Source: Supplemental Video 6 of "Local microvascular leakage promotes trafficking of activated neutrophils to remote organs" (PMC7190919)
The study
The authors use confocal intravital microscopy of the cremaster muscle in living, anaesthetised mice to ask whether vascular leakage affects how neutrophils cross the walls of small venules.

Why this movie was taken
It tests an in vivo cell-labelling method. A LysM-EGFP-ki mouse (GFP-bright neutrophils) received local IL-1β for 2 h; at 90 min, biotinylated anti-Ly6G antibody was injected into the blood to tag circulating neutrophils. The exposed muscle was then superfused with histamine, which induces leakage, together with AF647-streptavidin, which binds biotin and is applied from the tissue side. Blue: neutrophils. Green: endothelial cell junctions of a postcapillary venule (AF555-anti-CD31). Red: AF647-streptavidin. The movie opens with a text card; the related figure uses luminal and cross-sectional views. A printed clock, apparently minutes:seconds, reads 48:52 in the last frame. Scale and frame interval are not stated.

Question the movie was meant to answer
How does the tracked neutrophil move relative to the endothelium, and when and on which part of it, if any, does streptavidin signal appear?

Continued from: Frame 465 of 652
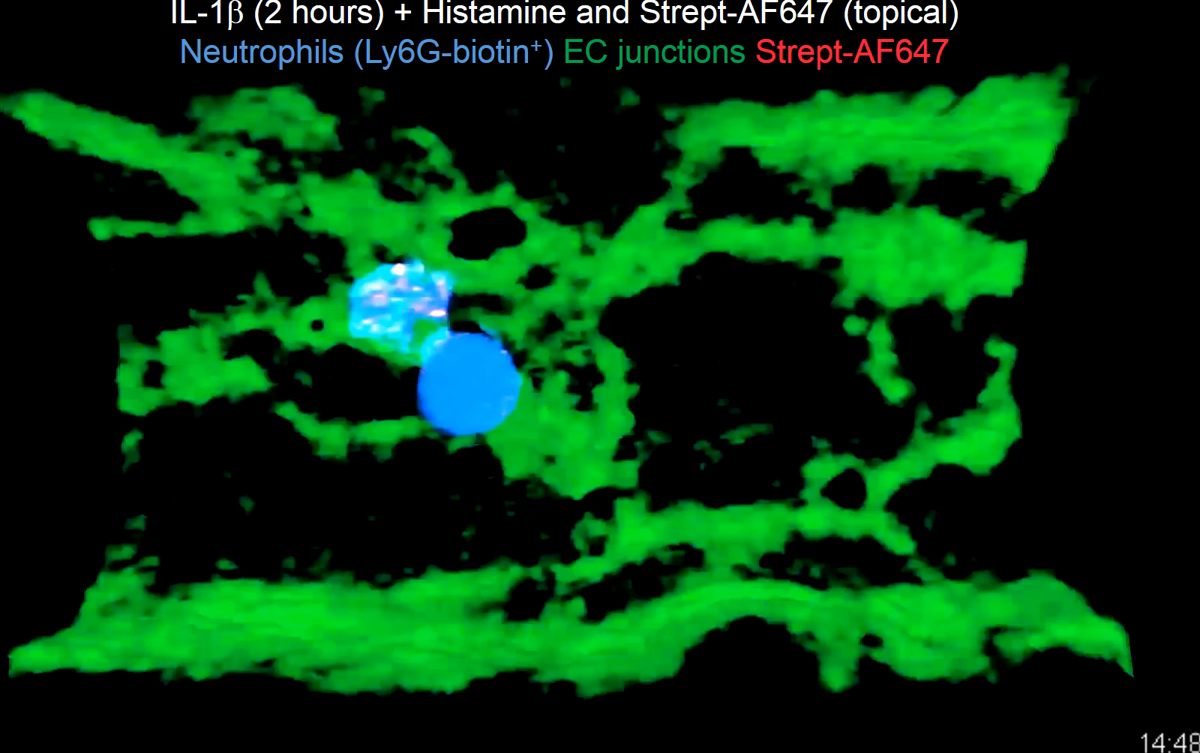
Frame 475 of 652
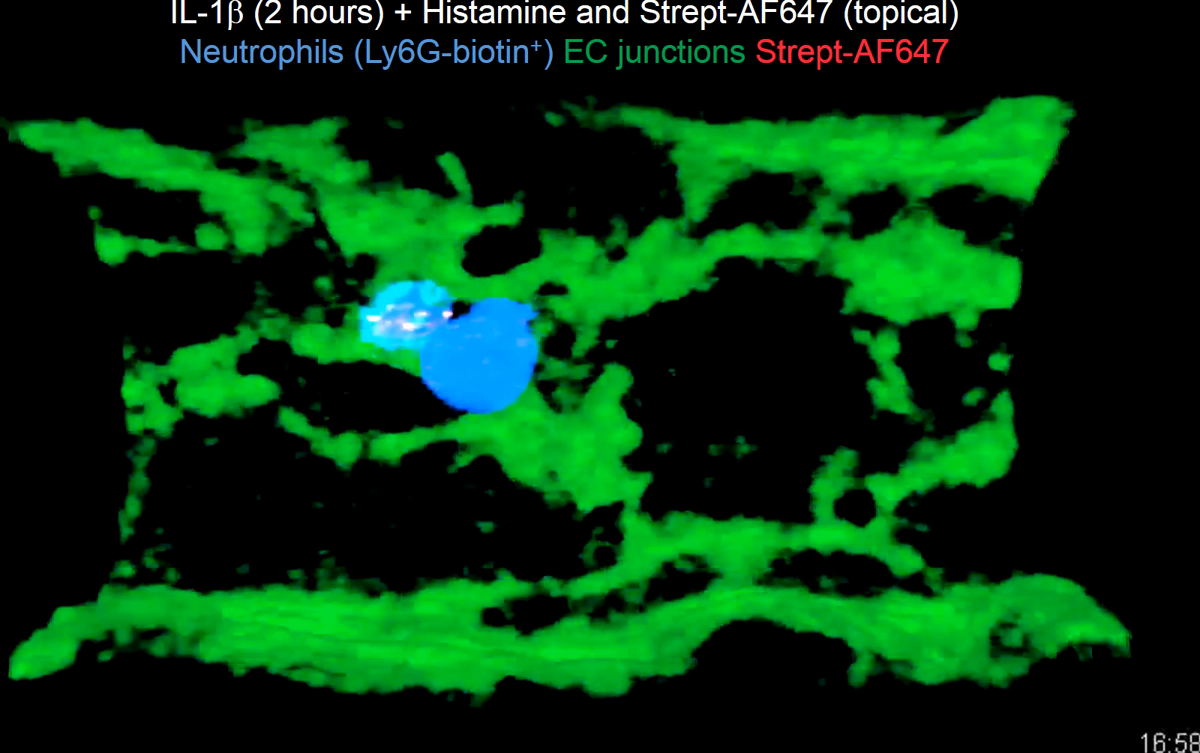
The neutrophil now appears to be reversing, with cytoplasm passing back through the junction toward the blood. By 16:14 the luminal lobe is larger and broader at its base, and by 16:58 it has grown again and raised a blunt bump, while the sub-endothelial lobe has become smaller and flatter. Such opposite changes favour one cell over two touching cells and strengthen the reversal I had only guessed at. The venule wall also shifts, so foreshortening may exaggerate the flattening.

Actomyosin contraction of the sub-endothelial part, with expansion into the roomier lumen, could drive the flow, but neither force is visible here.

Streptavidin stays concentrated on the sub-endothelial lobe. A few specks reach the luminal lobe at 16:14, but it is nearly clean again by 16:58, so cytoplasm is returning ahead of most tagged membrane, perhaps because cross-linked Ly6G lags at the rear. The picture at 15:31 repeats 14:48, so it shows no real pause.

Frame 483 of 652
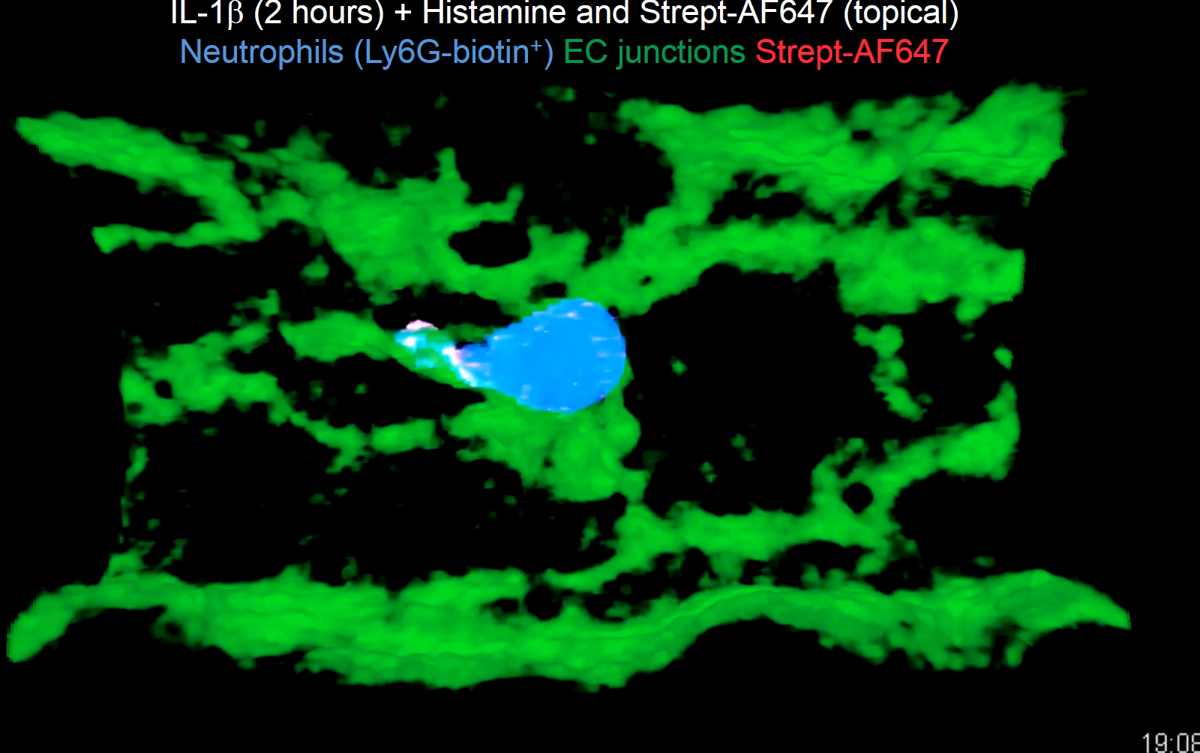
The neutrophil has pulled most of its body back through the junction into the lumen, which makes reversal the clear reading. By 19:08 the sub-endothelial lobe has collapsed into a thin tail, still partly overlain by CD31. The luminal part has become a broad, pear-shaped body that has moved along the wall away from the crossing site. One continuous tapering body makes two touching cells very unlikely. The cell has probably repolarised, with a front in the lumen and a contracting rear, or uropod, still held at the junction by adhesion or the tight passage.

Streptavidin is now packed onto that tail and reaches the base of the luminal body, while the rest carries only scattered specks. This supports tagged membrane trailing the cytoplasm. In other work, cross-linked surface proteins are swept to the uropod, so the mark may gather there as well as lag.

The view at 17:41 and 18:25 repeats 16:58, so the withdrawal's speed within those roughly two minutes is unresolved.

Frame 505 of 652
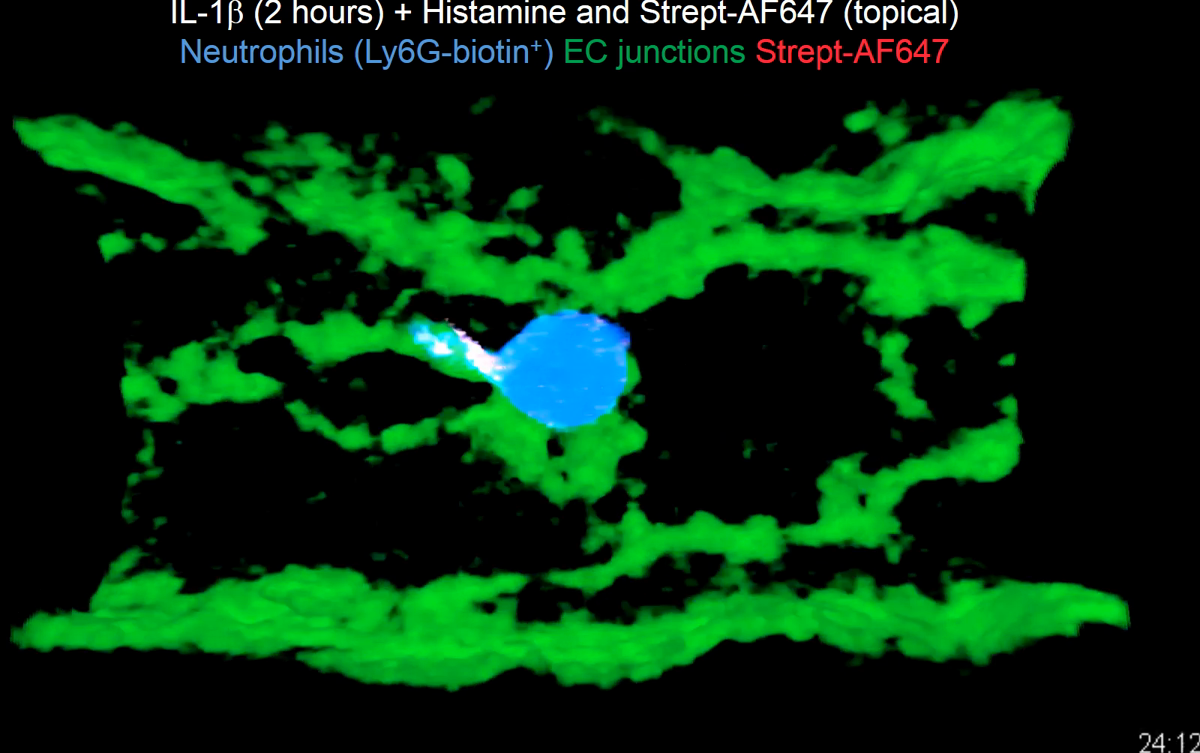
The neutrophil is now almost wholly back in the lumen, but its rear is still caught at the junction, so the fast withdrawal has given way to a tethered phase. Between 19:08 and 24:12 the luminal body makes no lasting advance: it reaches slightly farther along the wall by 23:29, then is back near its earlier position and rounder by 24:12. The pear-shaped taper has become a sphere joined abruptly to a narrow tail. The tail is probably held by integrin adhesion beneath the endothelium or gripped by the junction; in other work, delayed uropod release similarly limits leaving the venule wall. Rounding suggests cortical tension with little forward protrusion.

Streptavidin stays packed along the tail, densest by 24:12 where it meets the body, while the body carries only faint specks. Tagged membrane may be gathering at the luminal entrance, but full return of the mark is not yet shown. The view at 20:35 repeats 19:08, so the timing of the change before 23:29 is unresolved.

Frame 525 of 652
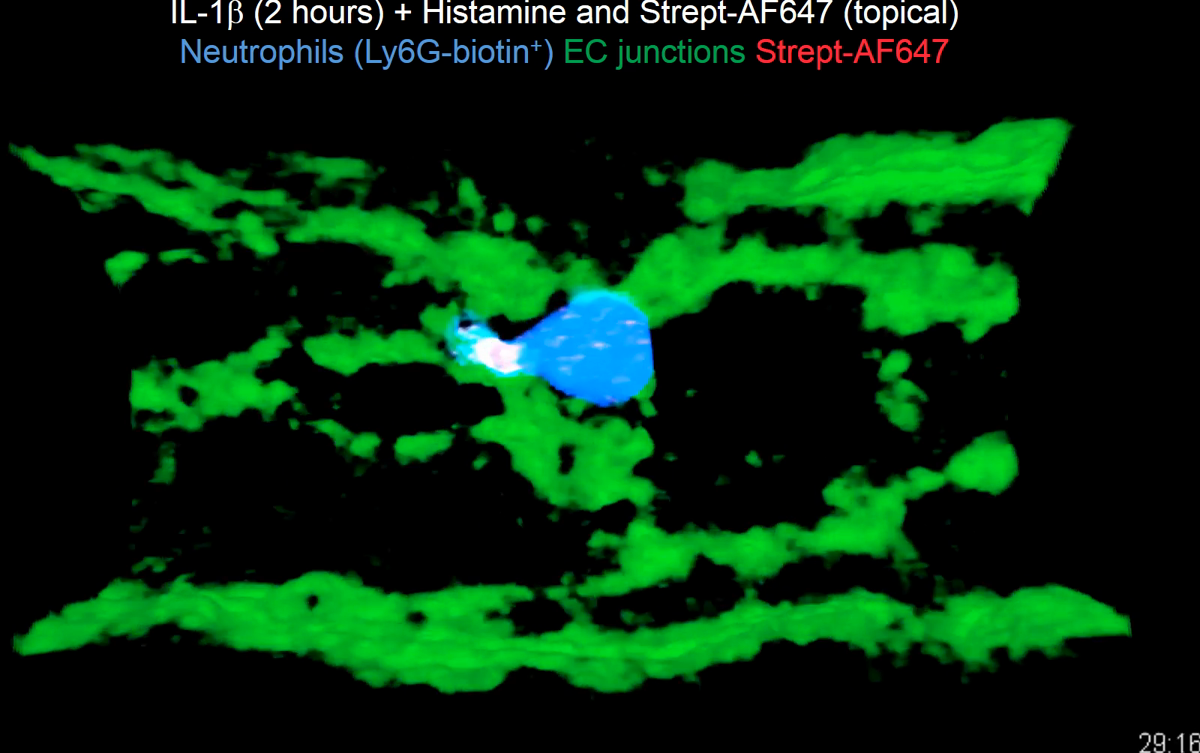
The neutrophil swings back and forth on a rear that is still held at the junction. Its luminal body first slips back toward the crossing site by 26:23, as the base of the tail broadens, so the body is still mechanically coupled to whatever holds the rear. By 29:16 the body has moved forward along the wall by about half its width and regained a taper with a blunter front, while the tail tip has also advanced and the tail is shorter. This is probably renewed luminal traction combined with rear contraction, and perhaps partial loss of adhesion, but the rear does not come free. The advance exceeds the modest shift of the surrounding junctions.

Streptavidin, spread along the tail and briefly reaching the base of the body at 26:23–27:06, is a dense clump at the neck by 29:16. This strengthens the idea that cross-linked Ly6G is gathered rearward, as in uropod capping. CD31 still overlaps the tail tip, so complete return to the lumen is not yet shown.

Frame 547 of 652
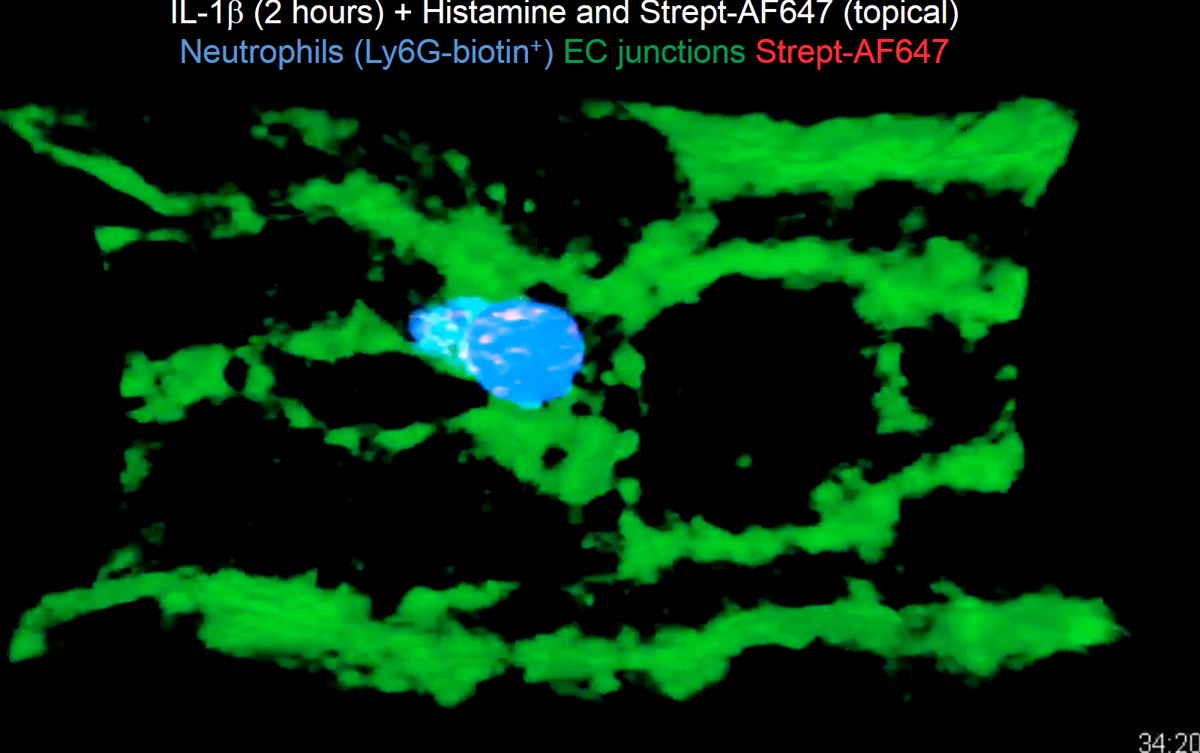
The neutrophil has not freed its rear: its body slips back toward the crossing site and the part under the junction grows again. The body is still elongated at 30:00, rounder by 32:10, and retreats through 32:53. By 34:20 it is a near-sphere pressed against a broader, CD31-overlain rear lobe. The retreat exceeds the shift of the nearby junctions, though a tilt of the venule may exaggerate the lobe's regrowth. Cytoplasm is probably flowing back through a passage that is still open, as luminal traction weakens while the rear stays anchored; renewed probing outward is also possible.

The dense streptavidin clump, still at the neck at 32:53, is dispersed over the rear lobe by 34:20, with more specks on the luminal body. Rearward gathering of Ly6G therefore looks reversible, and some tag may be spreading forward, although the body could be hiding part of the clump. The view at 30:43 repeats 30:00.

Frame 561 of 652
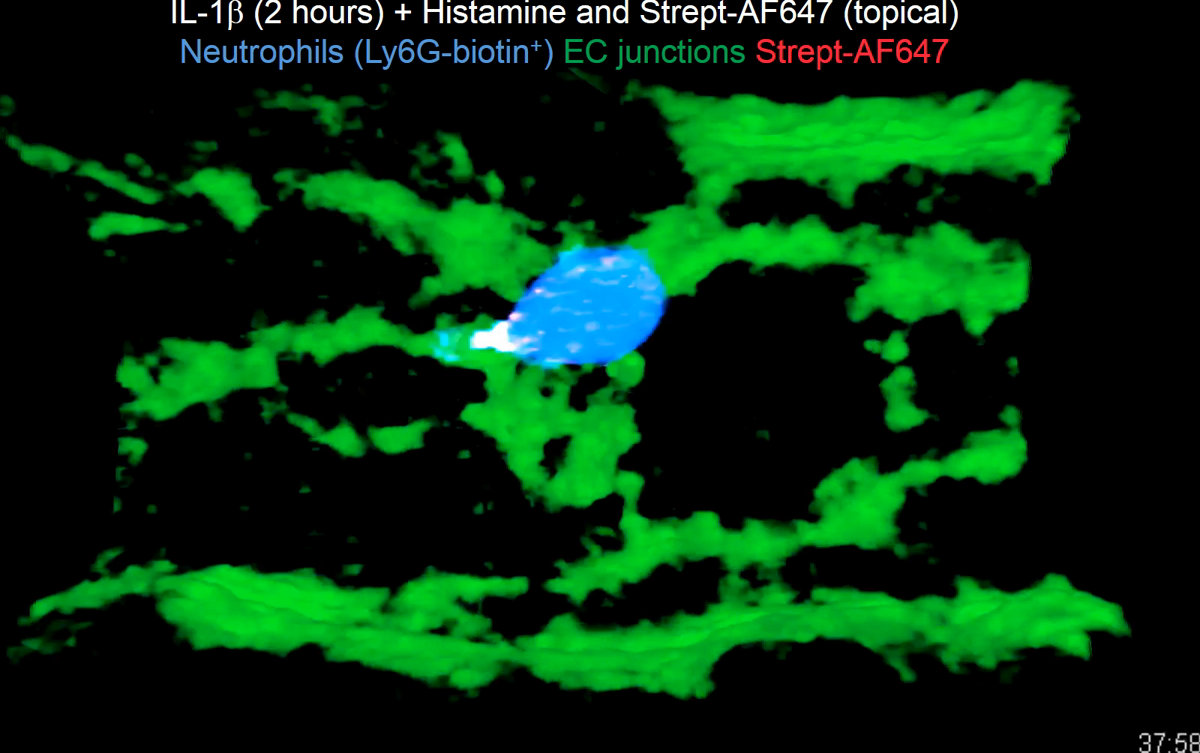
The neutrophil makes a second, stronger withdrawal into the lumen, so the regrowth of its sub-endothelial lobe was temporary, whether it was passive backflow or a failed outward probe. The broad lobe persists at 35:04, then shrinks at 36:31 and 37:14 as the luminal body enlarges into a sphere, consistent with cytoplasm draining back through a passage that stays open. By 37:58 the body is ovoid and lies roughly three quarters of its width farther along the wall than at 34:20, leaving a thin tail whose CD31-overlain tip has advanced far less. Luminal traction and rear contraction have probably resumed against the same anchored rear.

Streptavidin, scattered over the rear lobe at 34:20–35:47, is again a dense clump at the neck by 37:58. Visible tag falls by about a third while the rounded body sits over the rear, then recovers as the cell elongates. At least part of the clump was therefore probably hidden, so its return fits exposure of the tail as well as renewed capping of cross-linked Ly6G at the uropod. The CD31-overlain tip lies beyond the clump and is still caught. The view at 35:47 repeats 35:04, so the onset is unresolved.

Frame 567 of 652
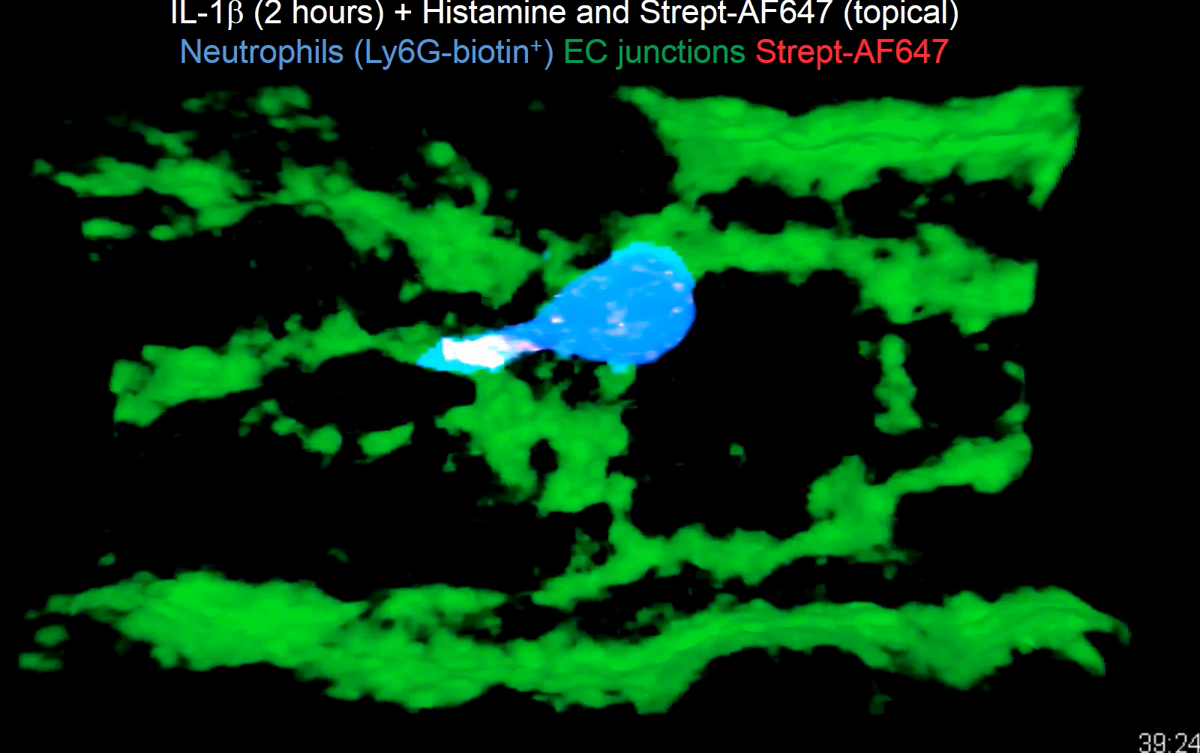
The neutrophil stretches rather than lets go: its luminal body advances again along the wall while its rear stays caught at the crossing site. By 39:24 the body is a teardrop with a broad front, joined by a slender neck to a longer tail. The front's advance exceeds the shift of nearby junctions, but the tail tip's slight backward displacement does not, so the tip is best read as stationary. Luminal traction is probably pulling against adhesion or a tight passage, putting the tail under tension.

Streptavidin stays with the anchored tail as a longer, dense clump that now reaches near the CD31-overlapped tip, and a mostly clean neck separates it from the body. Tagged Ly6G is therefore not simply carried along with the body, which fits retention in a uropod, although tilt or stretching may have exposed more of the tail. The view at 38:41 repeats 37:58, so the extension's onset is unresolved.

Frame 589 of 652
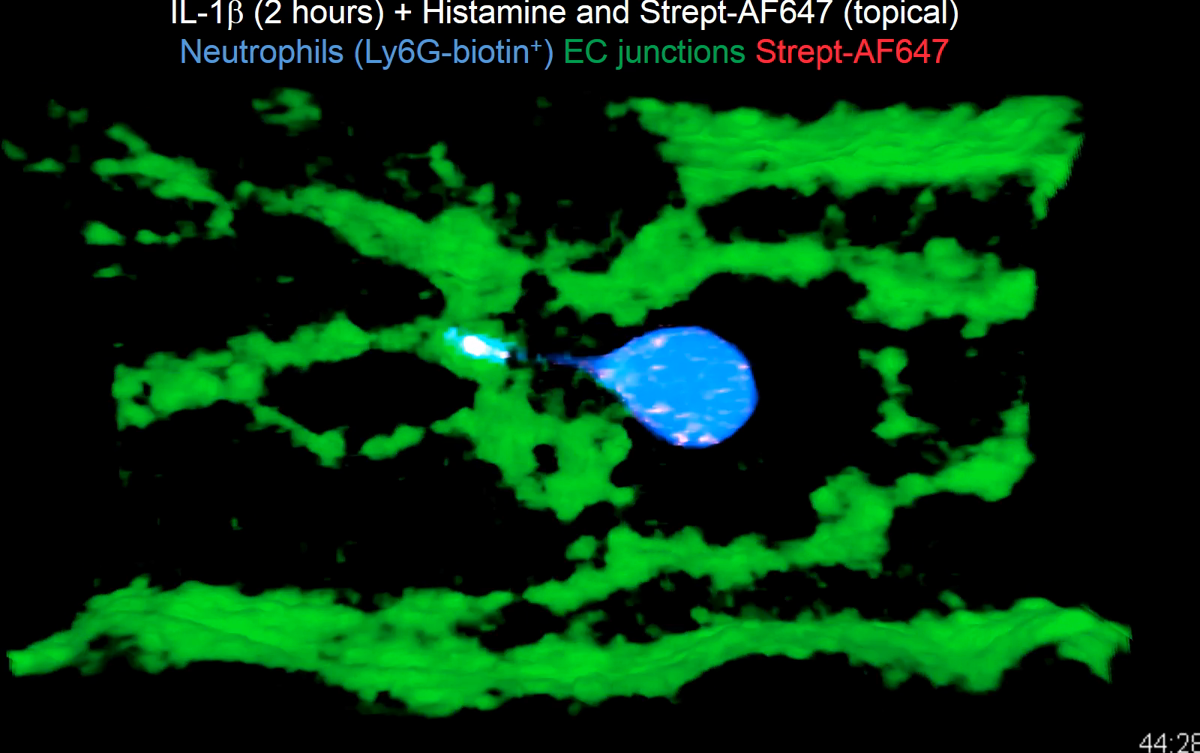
The neutrophil first draws part of its rear in, then stretches until only a faint thread joins its luminal body to a tip still caught at the crossing site. By 40:08 the tail tip has jumped toward the body by about 0.4 of a body width, and the neck has thinned, which fits partial release of the rear. The tip then holds while the neck refills by 40:51 and broadens by 43:02, as cytoplasm probably flows back into the tail. By 44:28 the body has swung clear of the junction beside it and over a CD31-poor endothelial surface, well beyond the shift of nearby junctions, and the tip has slipped about half of the way back. Luminal traction or drag from blood flow could pull the body; its rounded shape suits a cell straining on a tether, but flow direction is unknown.

Streptavidin spreads forward along the tail at 43:02, then splits: a small dense clump stays on the CD31-overlain tip, while the tagged fraction of the luminal body is roughly three times that at 40:08. Some tag has therefore probably reached the luminal surface before the rear is free, so rearward retention of Ly6G is incomplete. The rear may next retract with its clump or tear off, as neutrophil uropods can do in other work; detachment is not shown. The views at 41:35 and 43:45 repeat 40:51 and 43:02.

